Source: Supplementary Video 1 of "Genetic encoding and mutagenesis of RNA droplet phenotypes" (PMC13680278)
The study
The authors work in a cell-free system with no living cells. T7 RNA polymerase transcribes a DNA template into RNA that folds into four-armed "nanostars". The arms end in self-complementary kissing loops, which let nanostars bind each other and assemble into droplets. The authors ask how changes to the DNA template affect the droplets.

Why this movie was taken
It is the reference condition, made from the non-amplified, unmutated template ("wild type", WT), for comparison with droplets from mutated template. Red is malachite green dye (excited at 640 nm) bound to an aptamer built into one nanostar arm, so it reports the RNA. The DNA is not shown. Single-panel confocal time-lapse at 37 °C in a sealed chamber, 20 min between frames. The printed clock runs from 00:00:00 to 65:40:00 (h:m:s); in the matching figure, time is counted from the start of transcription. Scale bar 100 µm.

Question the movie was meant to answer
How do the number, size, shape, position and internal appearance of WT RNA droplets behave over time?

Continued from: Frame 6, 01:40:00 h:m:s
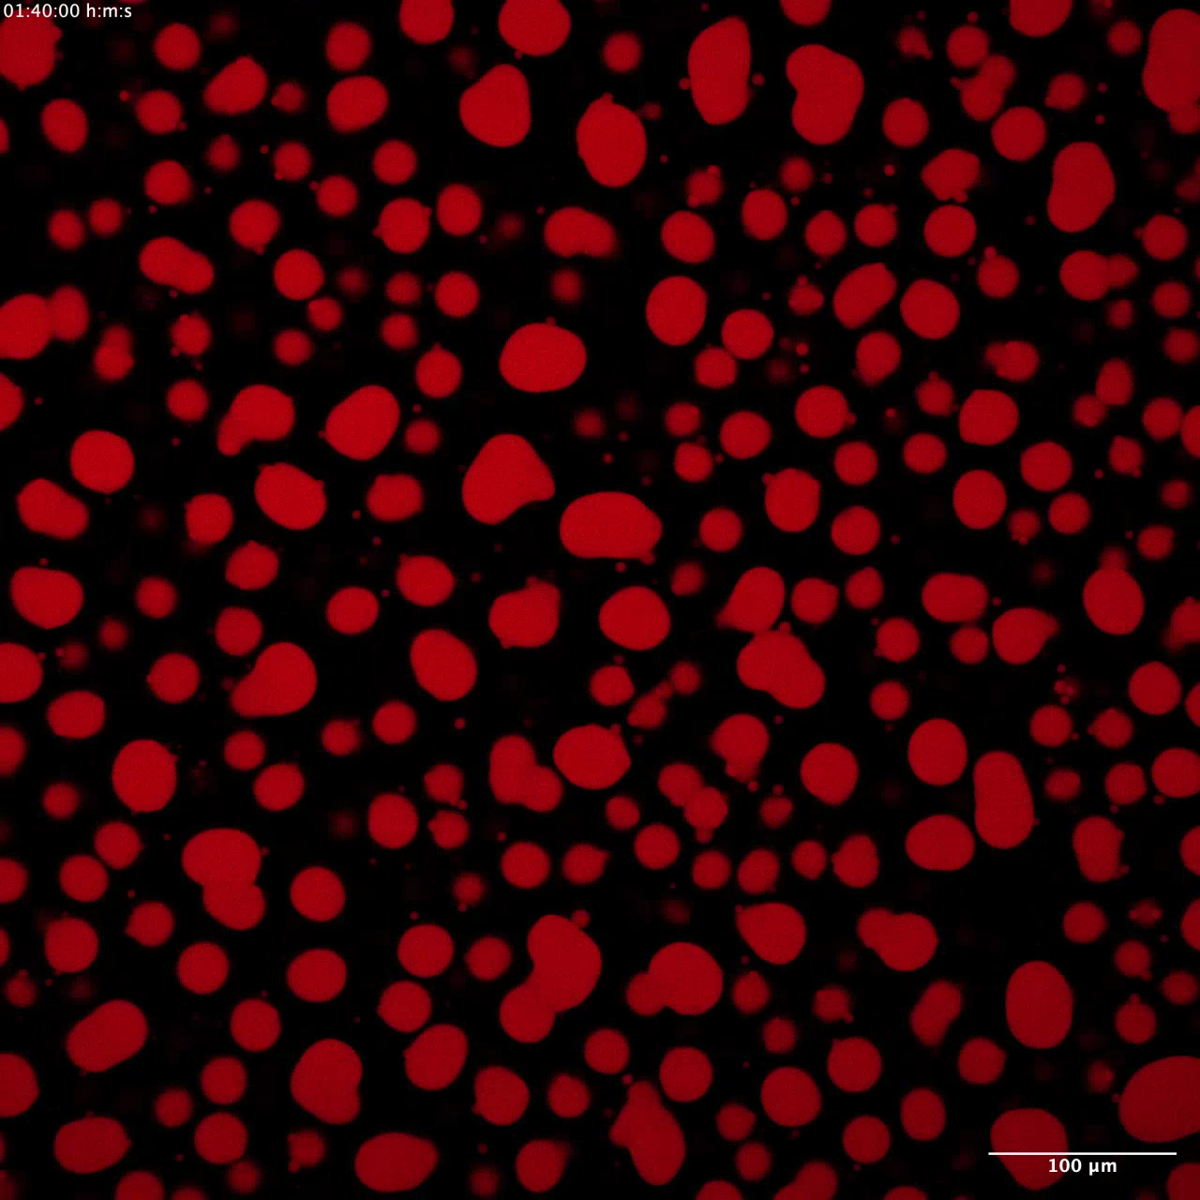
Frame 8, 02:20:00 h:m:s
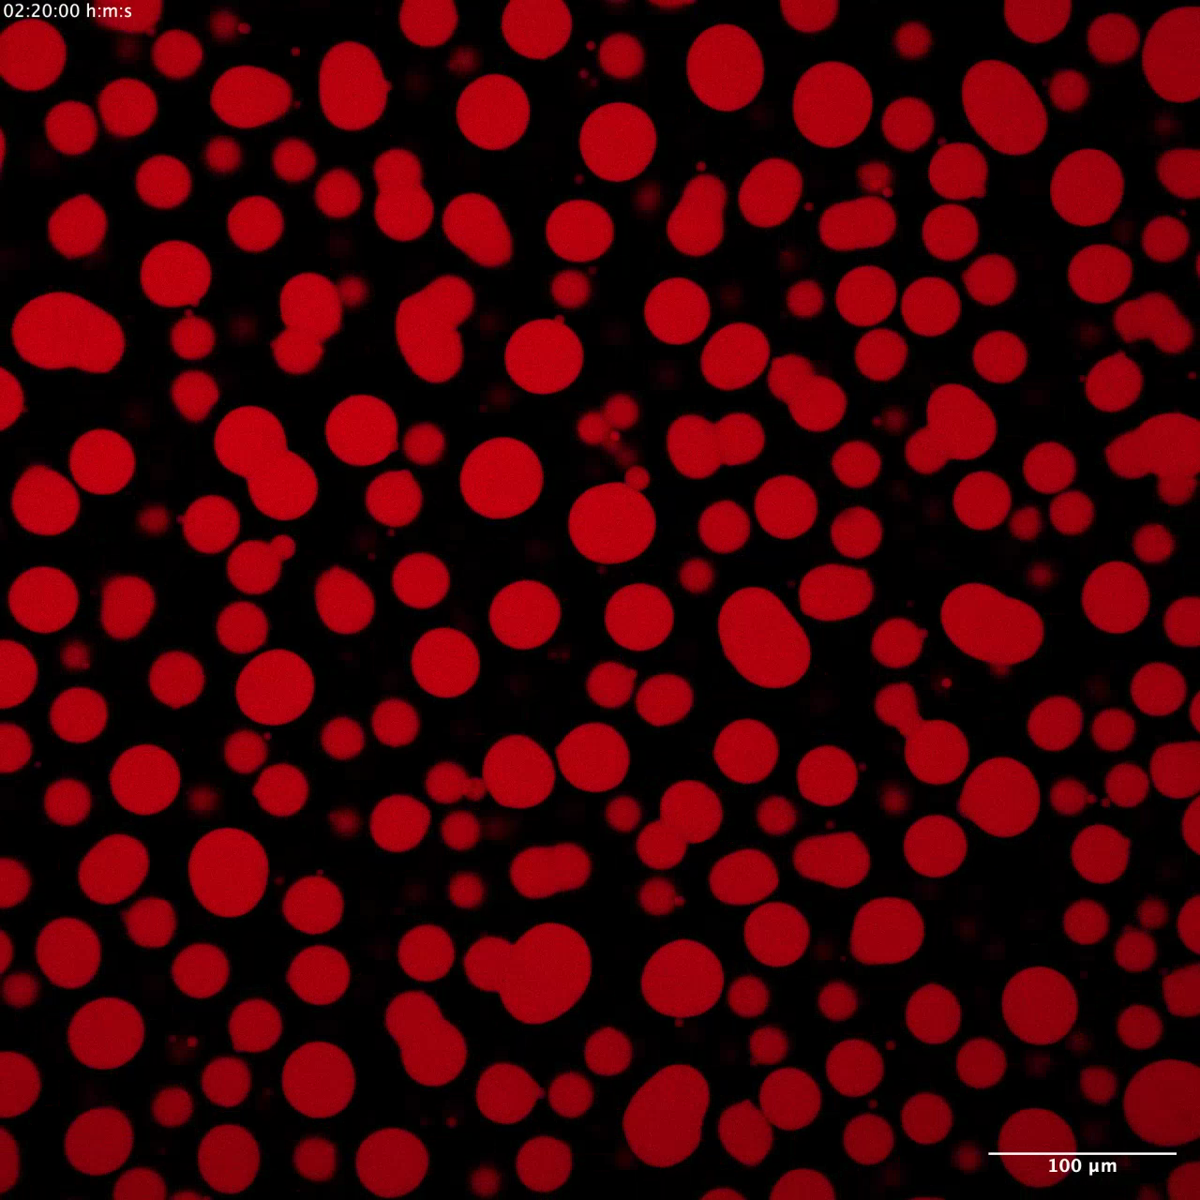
The RNA droplets are still coarsening by fusion, and the liquid now rounds up faster than new contacts form. In the right half, two droplets close together at 01:40 joined into a dumbbell and are now one smooth oval about 55 µm long. The 47 µm capsule is nearly round, and the bell-shaped body near the centre is a 43 µm disc. Necks disappear in roughly 20–40 min, so the kissing-loop bonds are clearly still exchanging partners.

Fully rounded droplets remain able to fuse: at upper left, two discs of about 40 µm drifted together and now share a broad neck. The RNA body count has dropped, and the beads studding larger bodies have mostly gone, probably absorbed. Droplets that did not fuse with a neighbour also grew, those of 20–30 µm by about 2 µm and those near 33 µm by about 1 µm in 40 minutes, and their signal rose by nearly a tenth. New RNA and absorbed beads are therefore still being added while fusion redistributes what is there. Malachite green signal remains even within droplets, with no cavities.

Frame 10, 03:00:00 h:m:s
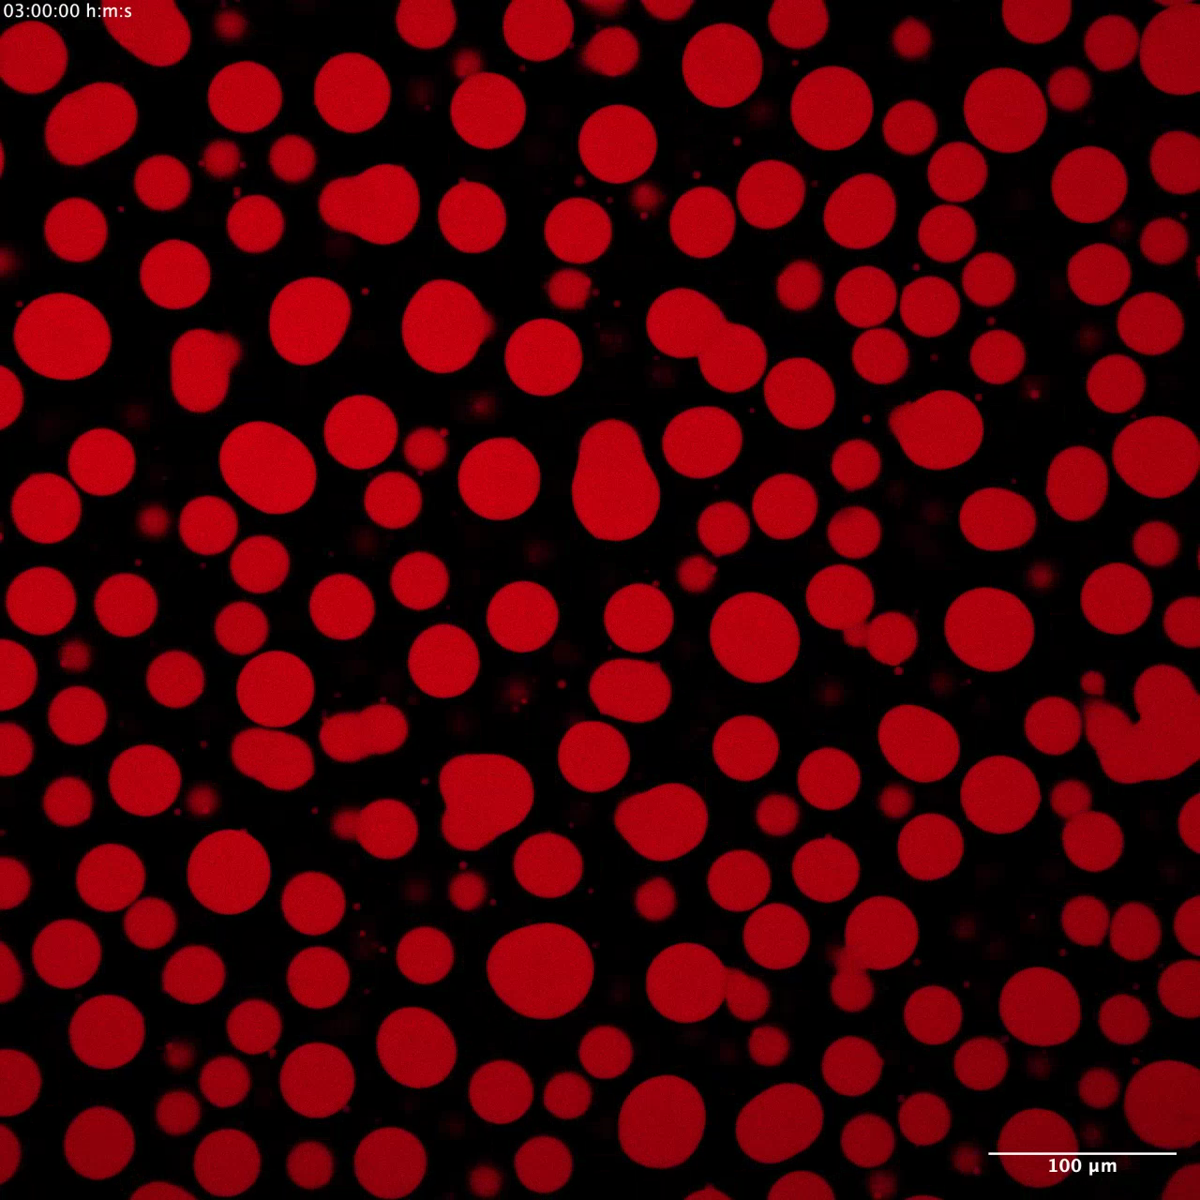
Meeting, rather than flow, now appears to limit coarsening: RNA droplets that touch merge and lose their necks within about 40 minutes, while those that do not touch change little. At upper left, the two fused discs have relaxed from a dumbbell through a capsule to an oval about 53 by 45 µm; the excess of length over width has roughly halved every 20 minutes, so kissing-loop bonds are still exchanging freely. Near the centre, two separate droplets joined and became a single oval, and two discs of about 37 µm now share a broad neck.

Isolated droplets have kept their place and gained only about 1 µm in width, a slower growth than before, so new RNA is still being added but less of it. Four close neighbours at upper right remain unfused. Resting on the floor probably restricts their movement.

Small droplets still supply some RNA: blurred beads beside a 46 µm disc gave way to a sharp lobe about 30 µm wide, which is now merging into a pear. Even malachite green signal, without cavities, gives no sign of ageing inside.

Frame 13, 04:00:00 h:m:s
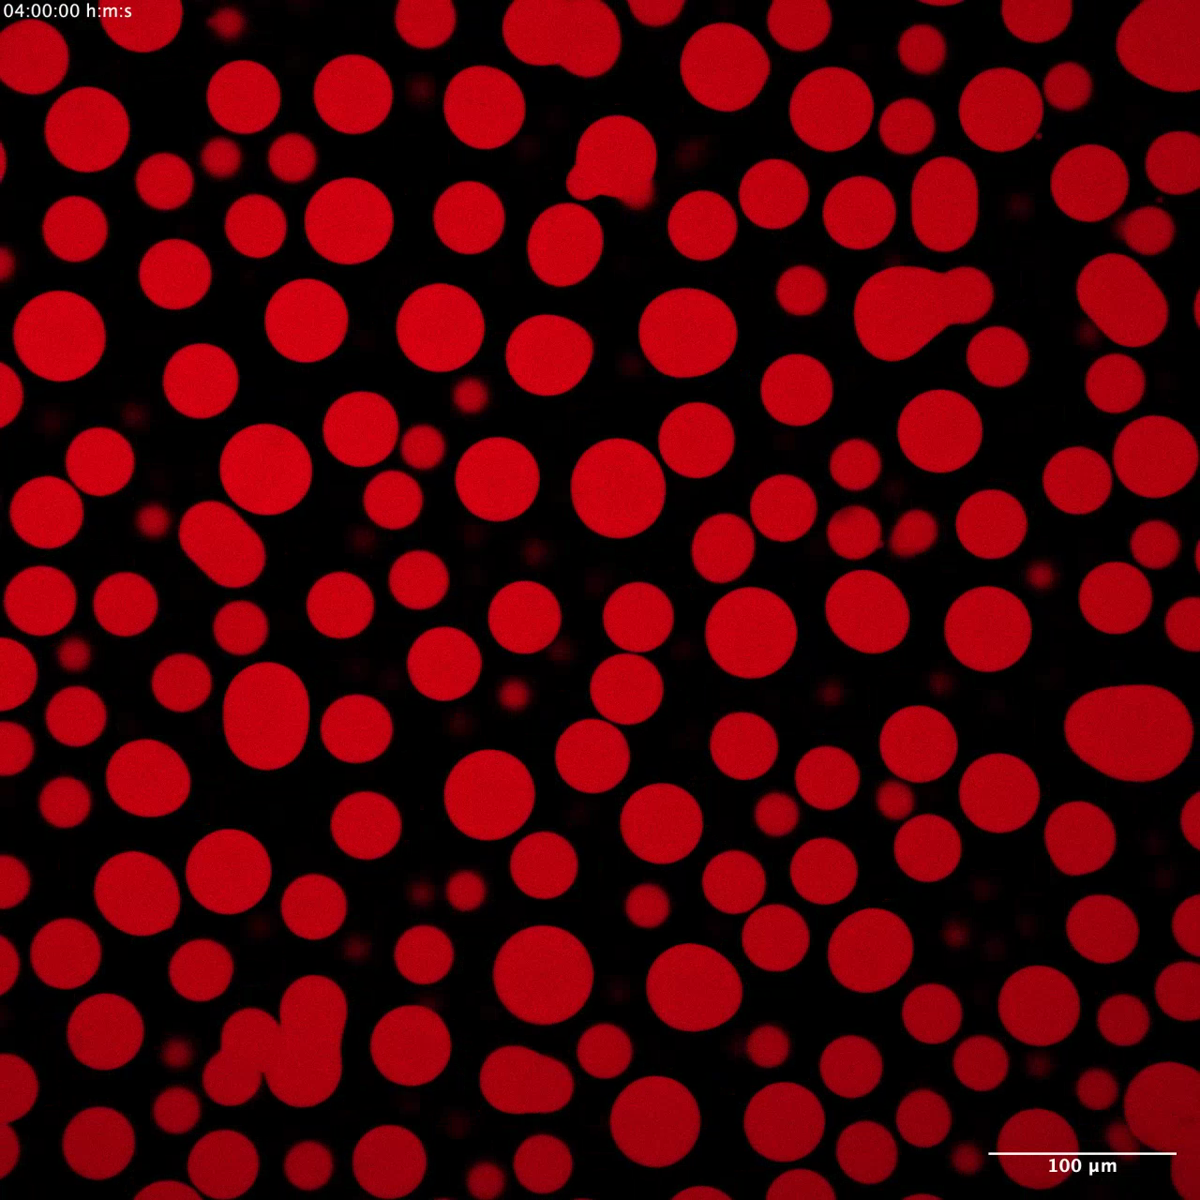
Coarsening now proceeds partly in cascades, with each fusion bringing RNA droplets into reach of further neighbours. The four close neighbours at upper right, unfused at 03:00, joined one after another: two merged against a third by 03:20, the third was absorbed by 03:40, and the fourth drifted a few micrometres inward and fused by 04:00. Droplets resting on the floor are therefore less immobile than I suggested. At lower left, four separate droplets are now one branched mass with an unfilled cleft. There, a bead about 10 µm wide that was absent at 03:00 lay between two of the droplets at 03:20, and by 03:40 they were joining, so small mobile beads probably act as bridges.

Kissing-loop bonds still exchange freely: the lobed mass at the right edge has relaxed to a smooth oval about 68 by 51 µm, and the central pear to a 50 µm disc. Untouched droplets gained a little under 1 µm in the hour and their malachite green signal rose by about 6%, while tiny specks have largely gone. New RNA may still be added slowly, though better aptamer folding, dye binding or a brighter laser could also raise the signal. Signal remains even within droplets, without cavities.

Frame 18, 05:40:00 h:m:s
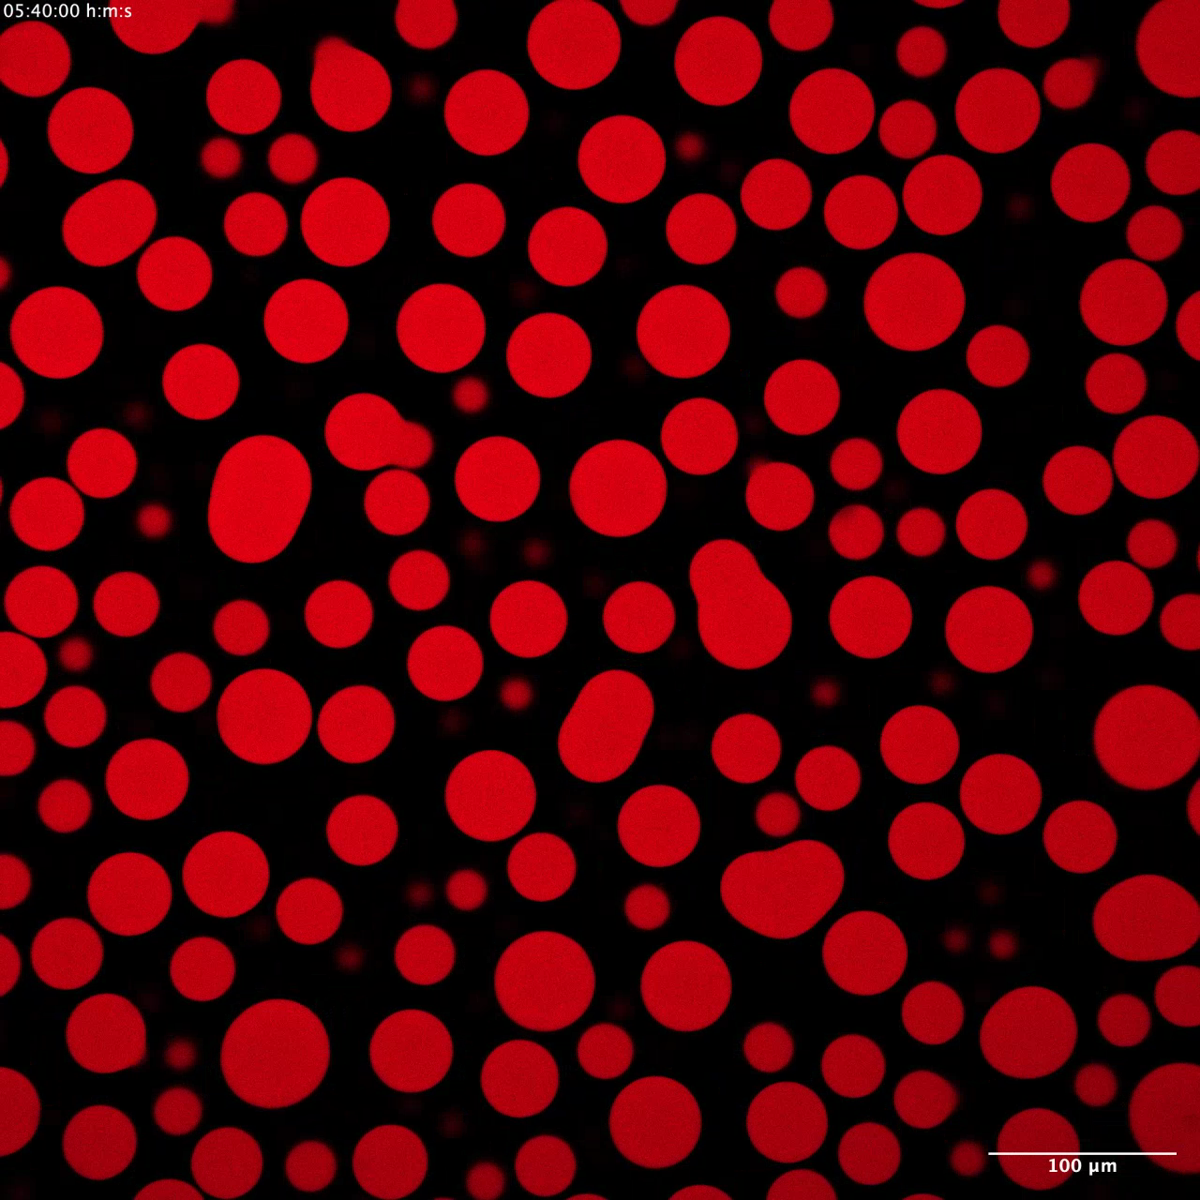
Fusion is still rebuilding the RNA population, but it now separates droplets as well as linking them, so the cascades I described can stop. Near the centre, three droplets sat in a chain with gaps of a micrometre or two until at least 05:00. Two then fused, and as surface tension shortened their joint body it pulled away from the third, opening a wider gap. Closeness alone therefore does not ensure merging.

Contact still leads to rapid flow. The branched mass at lower left closed its cleft within 20 minutes and is now a nearly round body about 58 µm across. Below centre, three separate droplets joined between 04:40 and 05:00 and have relaxed into a bean. At upper left, a droplet crossed a roughly 20 µm gap to its neighbour within 20 minutes, perhaps bridged by a small mobile bead.

Untouched droplets widened by only about half a micrometre. Malachite green signal inside them rose by about 6% again, so aptamer may still be accumulating or binding more dye, although a drift in laser power would look the same. Signal remains even across each droplet and without cavities, so no internal ageing is evident.

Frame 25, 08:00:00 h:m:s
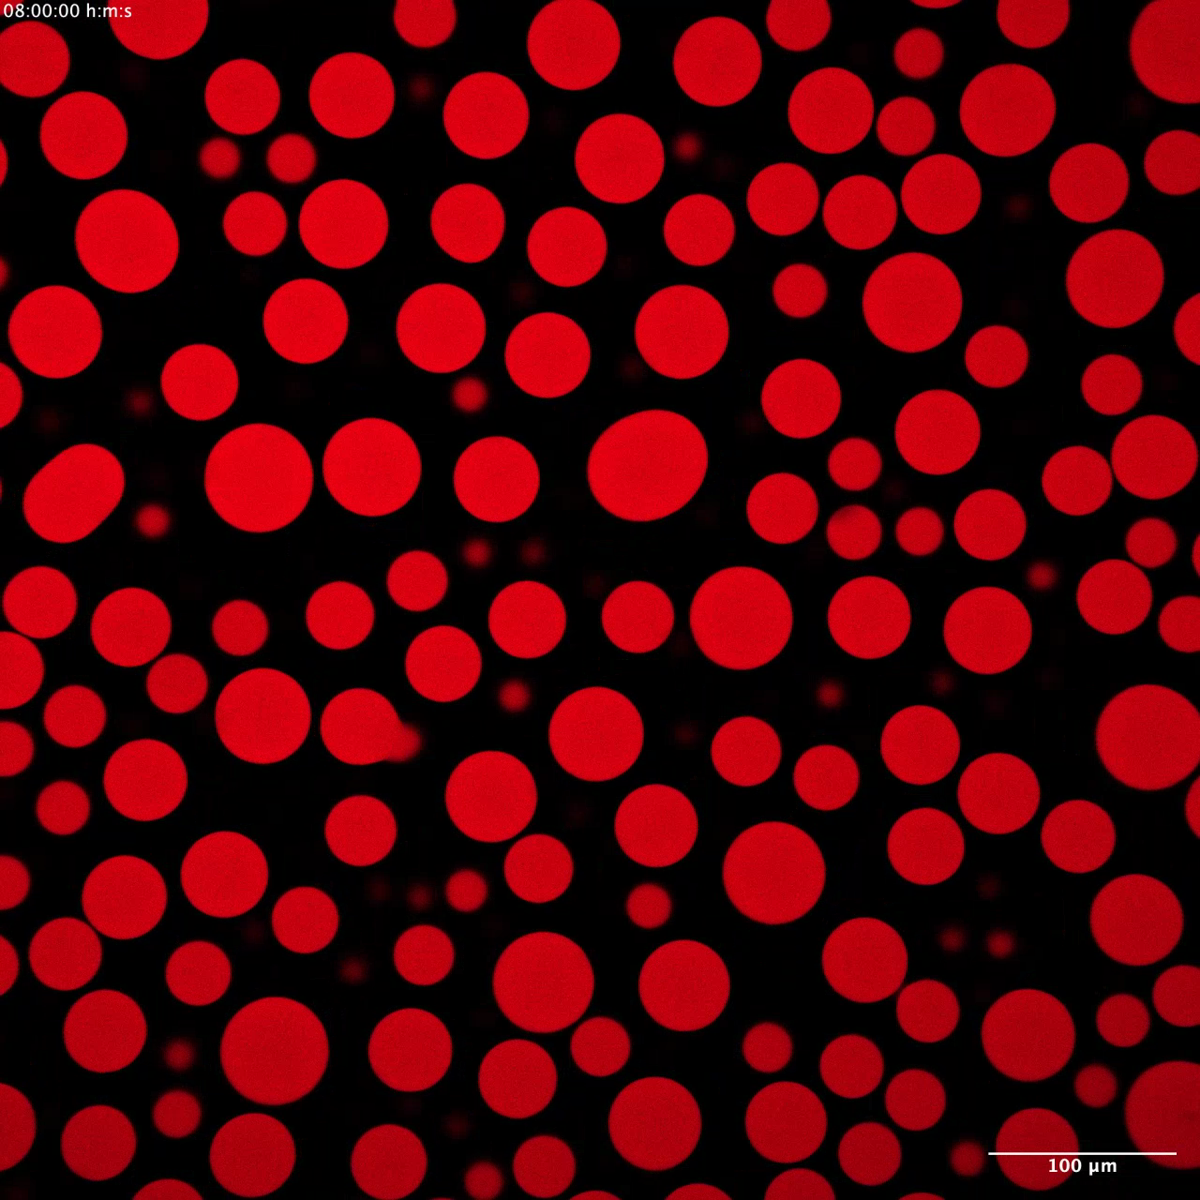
Small, out-of-focus RNA droplets now trigger several of the remaining fusions. In the left-centre, a blurred droplet that had sat beside a larger one since at least 04:00 was pressed against it at 05:40 and linked it to its lower neighbour by 06:00. Surface tension then drew the chain through bean and oval shapes into a disc about 52 µm across. This supports the bridging role I only guessed at earlier. At lower left, a blurred bead not seen at 06:00 lay between two droplets at 06:20 as they became one, and another has just reached a droplet left of centre, so a few beads still move. Focus alone cannot tell whether they came from above or from the floor.

Pairs also merged at upper left, upper right and centre. Necks disappear within about 40 minutes, but full rounding takes roughly 80–140, longest for the largest bodies; the central body is still oval. Larger bodies should relax more slowly even at constant viscosity, so this does not show hardening.

Untouched droplets have gained at most a few tenths of a micrometre and kept their place. Malachite green signal rose only 2–3% and stays even within droplets, so RNA supply is probably nearly spent and no internal ageing shows.

